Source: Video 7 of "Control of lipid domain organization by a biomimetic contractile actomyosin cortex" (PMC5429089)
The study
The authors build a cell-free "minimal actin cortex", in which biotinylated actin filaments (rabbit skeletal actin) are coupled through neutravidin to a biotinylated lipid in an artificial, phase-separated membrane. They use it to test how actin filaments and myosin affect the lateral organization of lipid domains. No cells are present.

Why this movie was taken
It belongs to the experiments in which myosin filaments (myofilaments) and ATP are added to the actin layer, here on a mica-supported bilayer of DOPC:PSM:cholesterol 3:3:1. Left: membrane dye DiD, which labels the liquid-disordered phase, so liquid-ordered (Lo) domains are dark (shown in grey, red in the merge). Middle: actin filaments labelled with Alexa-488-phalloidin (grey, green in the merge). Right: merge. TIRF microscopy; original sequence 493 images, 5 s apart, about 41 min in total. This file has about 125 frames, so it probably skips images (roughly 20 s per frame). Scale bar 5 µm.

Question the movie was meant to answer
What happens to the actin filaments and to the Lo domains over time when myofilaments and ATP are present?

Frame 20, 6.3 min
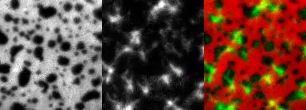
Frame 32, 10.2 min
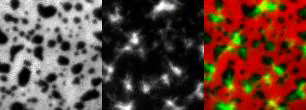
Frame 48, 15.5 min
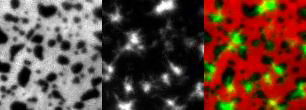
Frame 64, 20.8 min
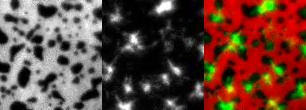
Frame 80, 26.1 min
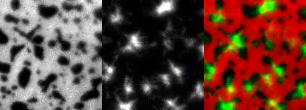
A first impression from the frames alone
A transient actin strand lies along the row of small Lo domains that later becomes the left arm of the V-shaped rod. Seen: a thin straight actin strand, not distinct at 7.9 min, is clear at 9.3 min. It runs from the upper central focus toward the upper-left focus, stays partly visible at 10.2-12.6 min, looks bent and detached at 13.9 min, then fades. By eye its line overlaps the row of submicrometre Lo domains that forms a continuous thin rod by about 26 min, more than 10 min after the strand has gone. The short spikes that stay on the focus also point toward the bases of the two rod arms. The notes record that the rods point toward the focus but not this strand. Inference: Lo-preferring anchors under a thin bundle may have collected or aligned Lo lipid along a line, so the rod would be an imprint of a vanished filament held by drag. If so, brief actin architecture could be stored as membrane shape. The alternative is that the domains already lay in a row and the strand settled on them because its anchors prefer Lo lipid.

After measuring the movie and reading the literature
Actin strand spans lipid spots already in line
In an artificial membrane, a thin actin strand lay along three small lipid domains that were already in a row, and the gap between two of them filled in as the strand faded; across the larger recording, domains with actin between them joined more often, but strands that came and went left no more joins than average.

What cannot be tested comes first: there is no myosin-free or actin-free movie and no second recording of this event, so cause is open. The finding is one strand and one rod arm.

The strand is real and on the line. It runs at 33-41 degrees against 34.5 for the arm, offset under 0.2 um at its clearest. About 4% of random lines, and 8% of radial lines around the focus, carry as strong a ridge. The membrane dye shows no bleed-through under bright actin.

Two parts of the story fail. First, the row of three domains is there in the first frame, so the strand did not line them up; actin also lies on the line from 2.3 min and only sharpens later. Second, the outer gap does not wait 10 min. It fills between 13 and 18 min as the actin ridge falls from 24 to 5 grey levels, with half-times of 15.0 and 15.5 min. Only the inner gap closes later. Against my reading, the outer gap crept up while actin was there, and its two domains came about 0.19 um closer before returning.

Video 7 is a crop of Video 5. In the rest of that field, pairs with an actin ridge across the gap bridged in 12 of 27 cases, without in 5 of 44. Shifting the actin map never matched that difference in 400 tries, and in the deepest gaps the count is 4 of 11 against 0 of 22. With no domain used twice it weakens to about 7 of 17 against 4 of 23. So in this recording actin between domains goes with joining. That is an association; pulling or fusing was not seen directly.

The imprint does not generalise. Of 18 outside pairs whose strand was later lost, 3 were bridged at the end, no more than the 24 of 115 overall. Bridging on strand loss did not repeat (2 of 4). In Video 6 a Lo tail left by contracting actin disappears.

The paper prints this field, with the rod visible, in Figure 3G, and describes actomyosin-linked Lo fusion; Figure 4 shows it in monolayers. It does not mention the strand. Lo domains along actin held by the same anchor lipid were shown by Honigmann et al..

Most likely, actin between close, already aligned domains helped them join. What is left is one thin Lo bridge that lasts about 25 min with almost no actin on it. Interest is low.

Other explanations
1) Imprint: the strand collected Lo lipid into a line that outlasted it. For: outer-gap Lo fraction creeps up under the strand and the bridge then stays to 41 min with a ridge of about 4-5; deep gaps with a ridge bridged in 4 of 11, without in 0 of 22. Against: row pre-dates the strand; lost-strand pairs bridged in 3 of 18 outside the crop, no more than 24 of 115 overall, and in 3 of 10 inside it (7 of 37 overall), this arm included. Weak form (strand helped bridge one gap that persisted) about 12%; strong form (strand aligned the domains) about 2%.
2) Release: the gap closes because the strand leaves. For: half-times 15.0 and 15.5 min in the outer gap; actin fell at the step in 8 of 11 bridging pairs in the main movie. Against: outside the crop 2 of 4 fell, and the right arm half-rises at 20.2 min while its actin half-falls at 24.8 min. About 5%.
3) Slow coarsening without actin. For: 5 of 44 pairs without a ridge bridged. Against: shift null and deep gaps, 0 of 22. About 5%; not excluded without a myosin-free control.
4) Artefact (drift, focus, cross-talk, misregistration): about 1%; against it checks, although frame 3 and some late frames are out of focus. In Video 5 the DiD panel is within 0.6 px of the merge.

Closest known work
Nearest: PMC5429089 (source, opened): same field, actomyosin-linked Lo fusion, domain pulled by actin in Figure 3F. Left as new: only the tracing of one strand and the pair count of actin against bridging.
PMC3957580 (Honigmann 2014, opened at passages): actin bound through DSPE-PEG-biotin gives Lo domains along the fibres; differs in having no myosin and fibres still present.
PMC13113970 (Pandey and Wohland 2026, opened at passages): fibre-like GPI-anchored-protein patterns follow actin in cells and vanish with latrunculin A, so no memory there.
PMC3545444 (Vogel 2013, listing only, not opened): myosin fragments and compacts membrane-bound actin.
Köster et al. 2016, cited by the source for Lo domain disappearance, was not found by search and not read.

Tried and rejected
Strand aligning the domains: rejected, row present at frame 1. Rod more than 10 min after the strand: rejected for the outer gap. Cross-talk and misregistration: rejected. Release as a rule: not repeated. Imprint as a rule: not repeated (3 of 18). My first version said that a thin ridge adds little; the shift null (p=0.0175) and the deepest gaps (4 of 11 against 0 of 22) make that too strong, and it is withdrawn. Caveats: thresholds chosen by hand; the Fisher tests of a check overstate independence; a check failed on a syntax error and was rerun as a check.

